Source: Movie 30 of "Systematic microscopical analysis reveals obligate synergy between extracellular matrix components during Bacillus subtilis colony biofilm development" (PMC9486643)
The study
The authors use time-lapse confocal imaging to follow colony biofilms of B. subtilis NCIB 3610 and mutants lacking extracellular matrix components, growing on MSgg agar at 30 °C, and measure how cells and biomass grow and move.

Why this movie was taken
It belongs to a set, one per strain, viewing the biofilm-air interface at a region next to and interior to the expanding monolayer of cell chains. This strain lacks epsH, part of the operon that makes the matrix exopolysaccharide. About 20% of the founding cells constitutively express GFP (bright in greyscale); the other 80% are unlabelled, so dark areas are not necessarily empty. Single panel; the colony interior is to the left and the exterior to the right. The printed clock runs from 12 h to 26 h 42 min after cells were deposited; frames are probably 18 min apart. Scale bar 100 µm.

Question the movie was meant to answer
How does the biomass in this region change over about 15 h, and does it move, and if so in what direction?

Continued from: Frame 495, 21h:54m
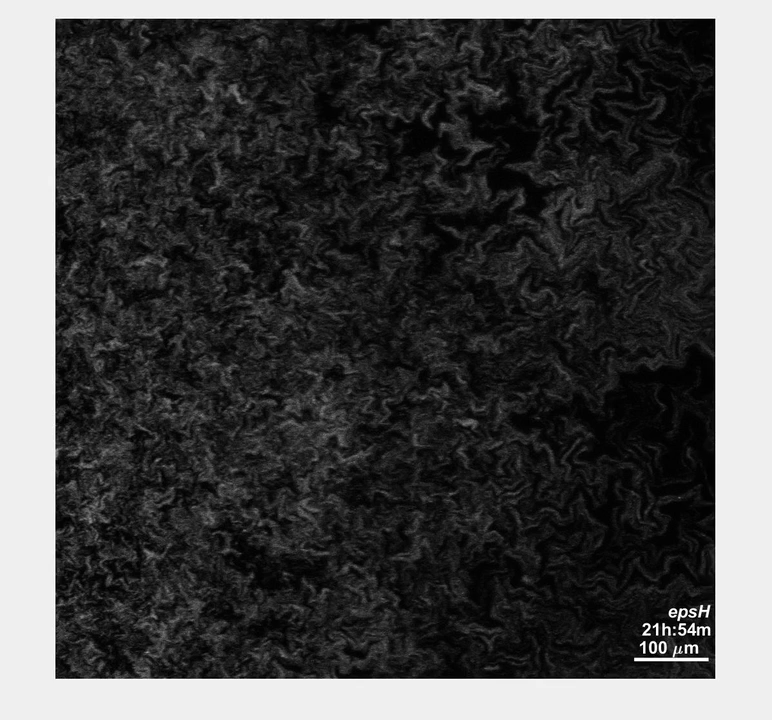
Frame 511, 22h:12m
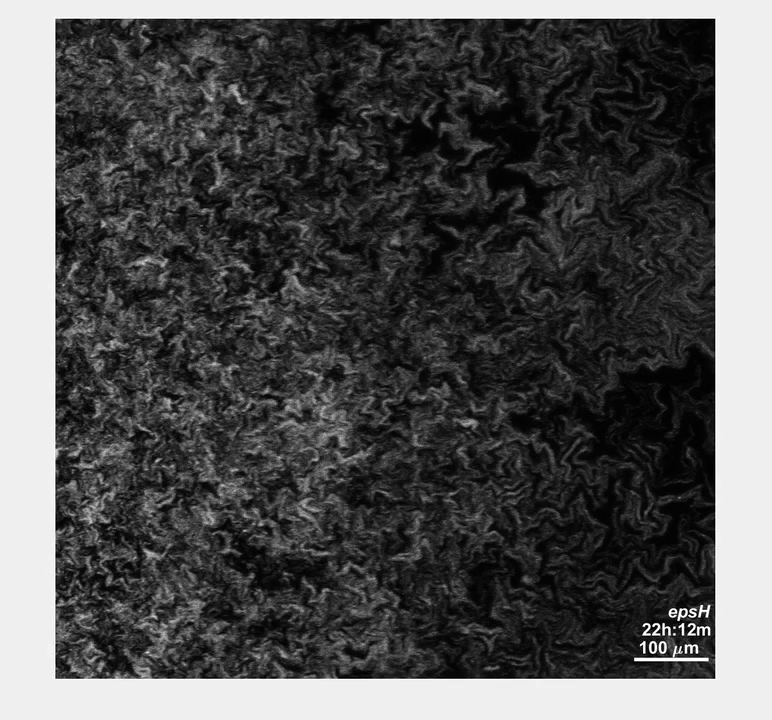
The folded chains hold their arrangement over these 18 minutes, with no resolvable flow toward the centre or the edge. In the deep interior, the hooked remnant of the star-shaped fold and the crescent-shaped fold keep their bends and separation, and the outer zigzags are just as still. Any growth at this level is too slow to show in one step, or is going into thickness.

The signal recovers about two-thirds of its loss in the interior but only about a quarter in the outer biomass, and the same folds return in the same places. Interior recovery this fast argues against lysis or GFP loss as the cause of the last dimming, and its unevenness favours focus over a simple change in detector gain. The large dark patch among the interior folds stays dark while its neighbours brighten. It is probably a block of unlabelled lineages, whose joined cells have kept together, although a local dip below the focal plane could look similar.

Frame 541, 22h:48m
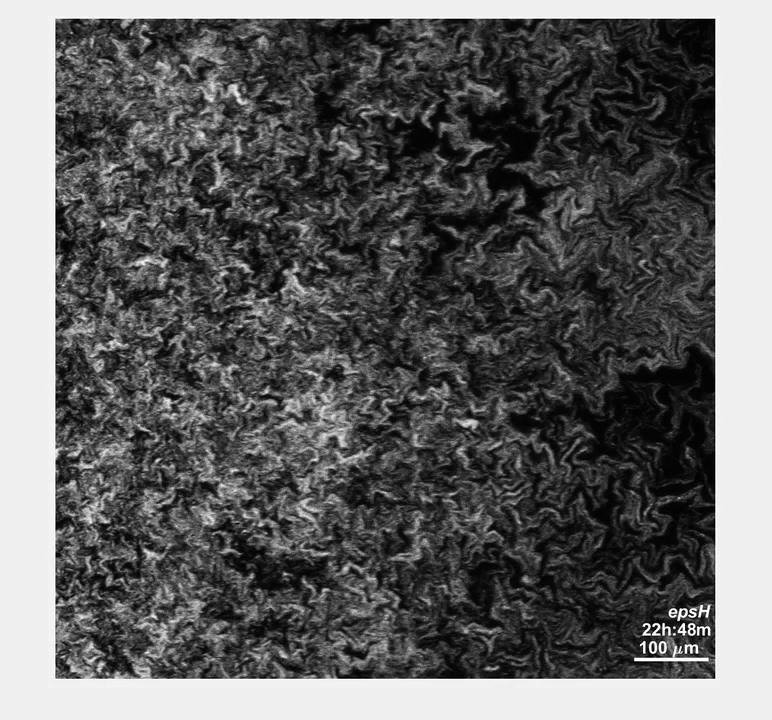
The chain network changes very little over these 36 minutes, and most of what remains is slow packing of the outer chains. The outermost chains move about half a micrometre inward relative to the deep interior, and neighbouring chains in the outer zone keep their direction over slightly less distance than before. Both changes are small, so crimping is now much slower than it was at 17 to 20 h. In the interior, the hooked remnant of the star-shaped fold and the crescent-shaped fold keep their bends and separation, and the unlabelled gaps keep their borders. Cells may still be growing upward or beneath this layer, which this view cannot show.

The signal changes little until 22 h 30 min, then rises strongly within one 18-minute step in young and old biomass alike. Making that much new GFP so quickly would need an abrupt, synchronous surge in synthesis across cells with different growth histories, which is unlikely for a constitutive reporter. Focus or detection remains the simpler cause, so the brightening is not evidence of added biomass.

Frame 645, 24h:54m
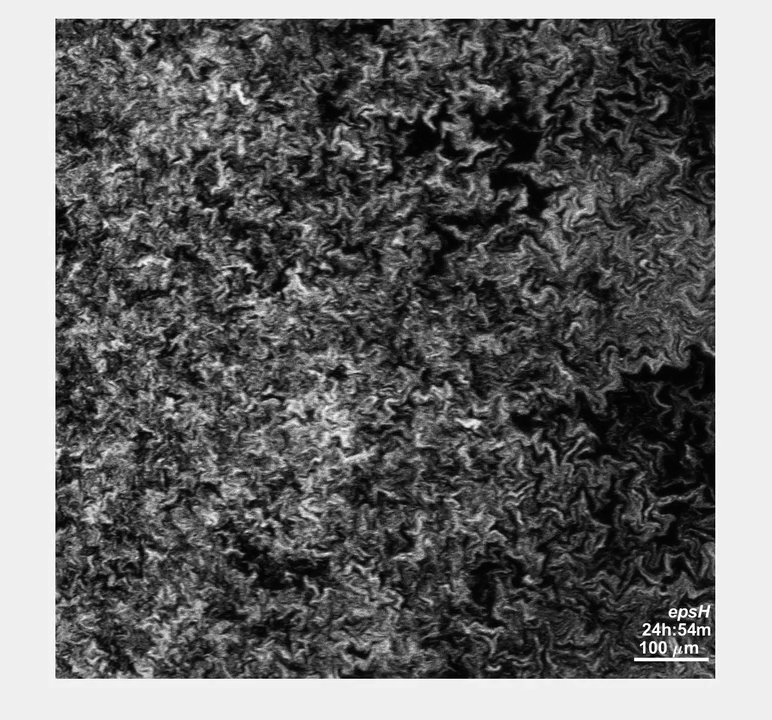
The outer chains continue to crimp very slowly over just over two hours. The distance over which they keep their direction falls from about 6.8 to 6.2 µm, and the labelled bundle's border with the dark gap becomes more finely scalloped. The outline of that border is only a few percent longer, so lengthening in the plane is now slow. Actively growing cells could double in this time, so most cells here are probably growing slowly or adding biomass vertically.

The field shifts about 3 µm outward almost as one piece, and the outermost chains lag by about 1 µm. Sample drift or a slow slide of the whole region would look alike here, but there is no sign that interior biomass is pushing past the outer chains. The large unlabelled patch in the interior keeps its outline.

Interior and middle signal climbs until about 23 h 24 min, fades to a low at 24 h 18 min, then recovers by 24 h 54 min, while the outer biomass stays almost constant. A change confined to one zone does not fit detector gain; slightly different depths are probably being sampled, through focal drift or slow thickening, which this view cannot separate.

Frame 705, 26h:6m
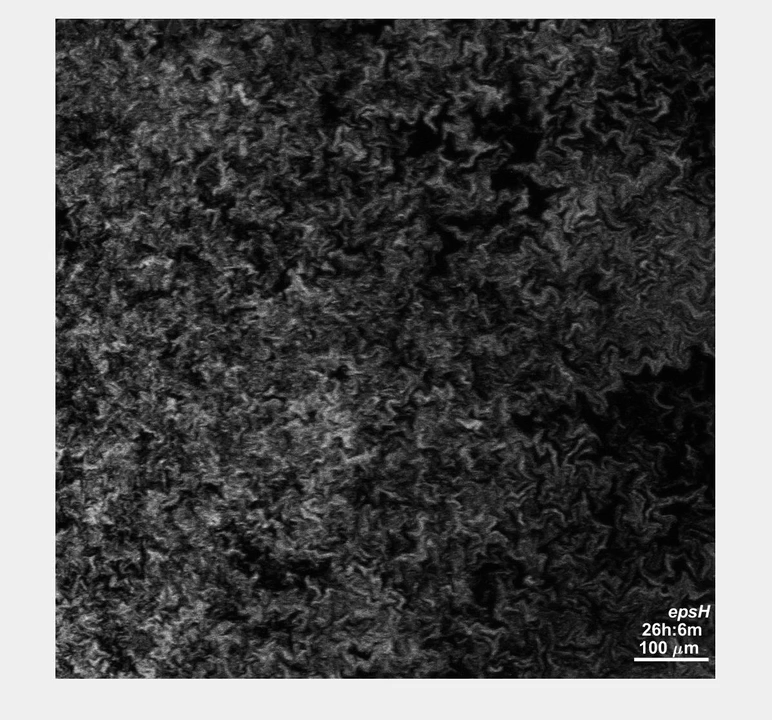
The chain network is now nearly static over 72 minutes, with crimping barely measurable. The distance over which outer chains keep their direction falls only from about 6.2 to 5.9 µm, and the scalloped border of the labelled bundle lengthens by no more than a couple of percent. In-plane growth here must therefore be very slow, or new biomass is going into thickness. The large unlabelled patch and the small bright folds in the interior keep their outlines. The field shifts about 2 µm outward nearly as one piece. The outer chains appear to lag by about 1 µm, but most of that comes in the last step together with the focus change, so I would not read it as flow.

The signal first fades in the deep interior while the outer bundle stays bright to 25 h 48 min. Then the outer and middle biomass dims sharply by 26 h 6 min, while the deep interior changes little. Biomass rising through the focal plane could produce the first, outward shift, but the reversal within 18 minutes would require implausibly rapid thinning. Uneven focus fits both better, though slow thickening could lie beneath it.

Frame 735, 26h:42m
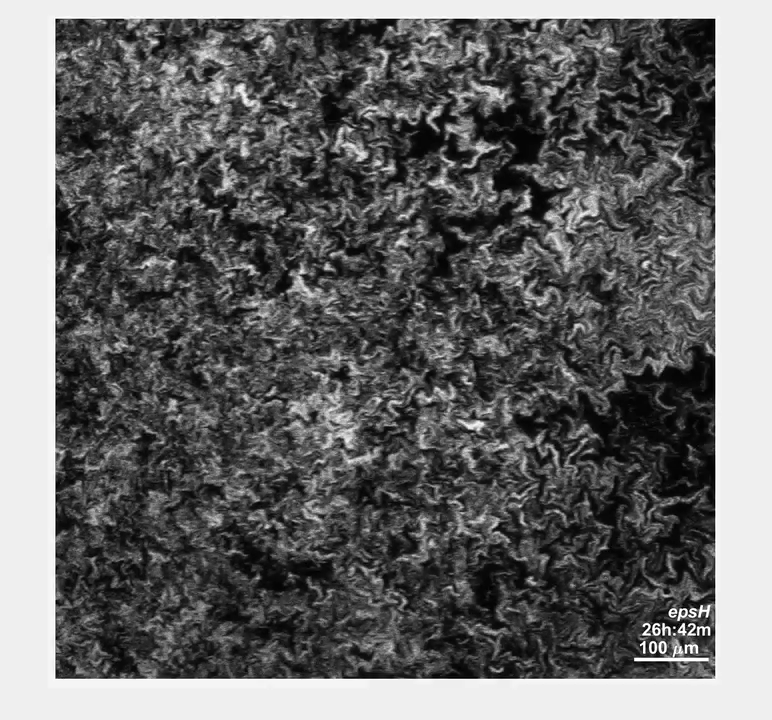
The chain network ends the movie nearly static. Over these 36 minutes the broad labelled bundle keeps its pleats and scalloped border, and the folds around the large unlabelled patch stay in place. The field shifts about 2 µm outward in common, and the outer chains' small lag of the previous interval reverses, as expected if it came from uneven focus. The signal first strengthens in the outer bundle while the deep interior fades, then rises widely in a single 18-minute step, which focus or detection still explains better than new cells or GFP.

Across the whole period, outer chains first lengthened, buckled and pushed outward, at up to about 10 µm per hour or more at 12 to 14 h and hardly at all by 17 h. They then kept crimping inside an almost fixed footprint, quickly until about 20 h and ever more slowly afterwards. Without exopolysaccharide, the chains still align and fold, and lineages stay apart. Crowding and friction probably hold them, while slower growth or vertical addition could explain the late stillness. Testing these needs thickness measurements, and showing what exopolysaccharide contributes to movement needs the wild type.

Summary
*B. subtilis* cells divide without separating, so growth lengthens whole chains; where chains cannot spread, they buckle. At 12 h the interior was already crumpled, while chains toward the edge formed long, smooth loops. Until about 17 h the outermost chains pushed outward while loops tightened into hairpins and distinct chains appeared in the dark outer zone. Outward motion faded, but folding did not: from 15 h to 20 h outer hairpins became fine zigzags, and crimping then continued ever more slowly to 26 h 42 min.

The distance over which outer chains keep their direction fell from about 17 µm at 12 h to 9 µm at 20 h and 6 µm at the end, close to the interior's 5 µm. Chains therefore probably kept lengthening slowly, storing length as smaller buckles. Neighbours and friction probably hold them even without exopolysaccharide. Whether the biomass thickened was not measured.

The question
The biomass changes mainly by progressive folding, which spreads from the interior across the whole region. It also moves, but unevenly. From 12 h to 17 h the outermost 100 µm or so moved roughly 18 µm outward relative to the deep interior, fastest before 14 h, while the middle zone moved about 5 µm inward. After that, relative movement was 1–4 µm, with outer chains packed slightly inward. The interior thus did not stream outward past them. From 22 h 12 min to the end the field shifted about 7–8 µm outward almost as one piece, which drift of the sample could explain; a slow slide of the whole region cannot be excluded. Outer signal peaks rose through the movie while interior peaks did not, which fits biomass building up in the outer zone, but rapid swings in focus or detection prevent a measurement.

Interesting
First, folding continues for hours after spreading stops, from loops of roughly 50–100 µm in the outer zone to about 20–30 µm at the end. I am sure of the change, since individual chains can be followed as they kink, and less sure of growth as the cause; tracing chain length in 3D stacks alongside division rates would test it.

Second, a smooth arch in mid-field closed into a compact bright knot by about 18 h 18 min and persisted to the end. Chains may have buckled upward there; in another chaining *B. subtilis*, chains lifted off the surface where fold directions collide (PMC6533293). Confidence is low to moderate; z-stacks, or a second constitutive label in all cells, would separate height from GFP differences.

Third, chains align into folded bundles, and unlabelled patches stay sharply bounded for hours, without exopolysaccharide. In sliding colonies, aligned edge bundles strictly required it (PMC4403855), so conditions or other adhesives may matter. I am confident of the pattern, less so of the mechanism; two-colour labelling, the wild type and a mutant with reduced chaining would test it.

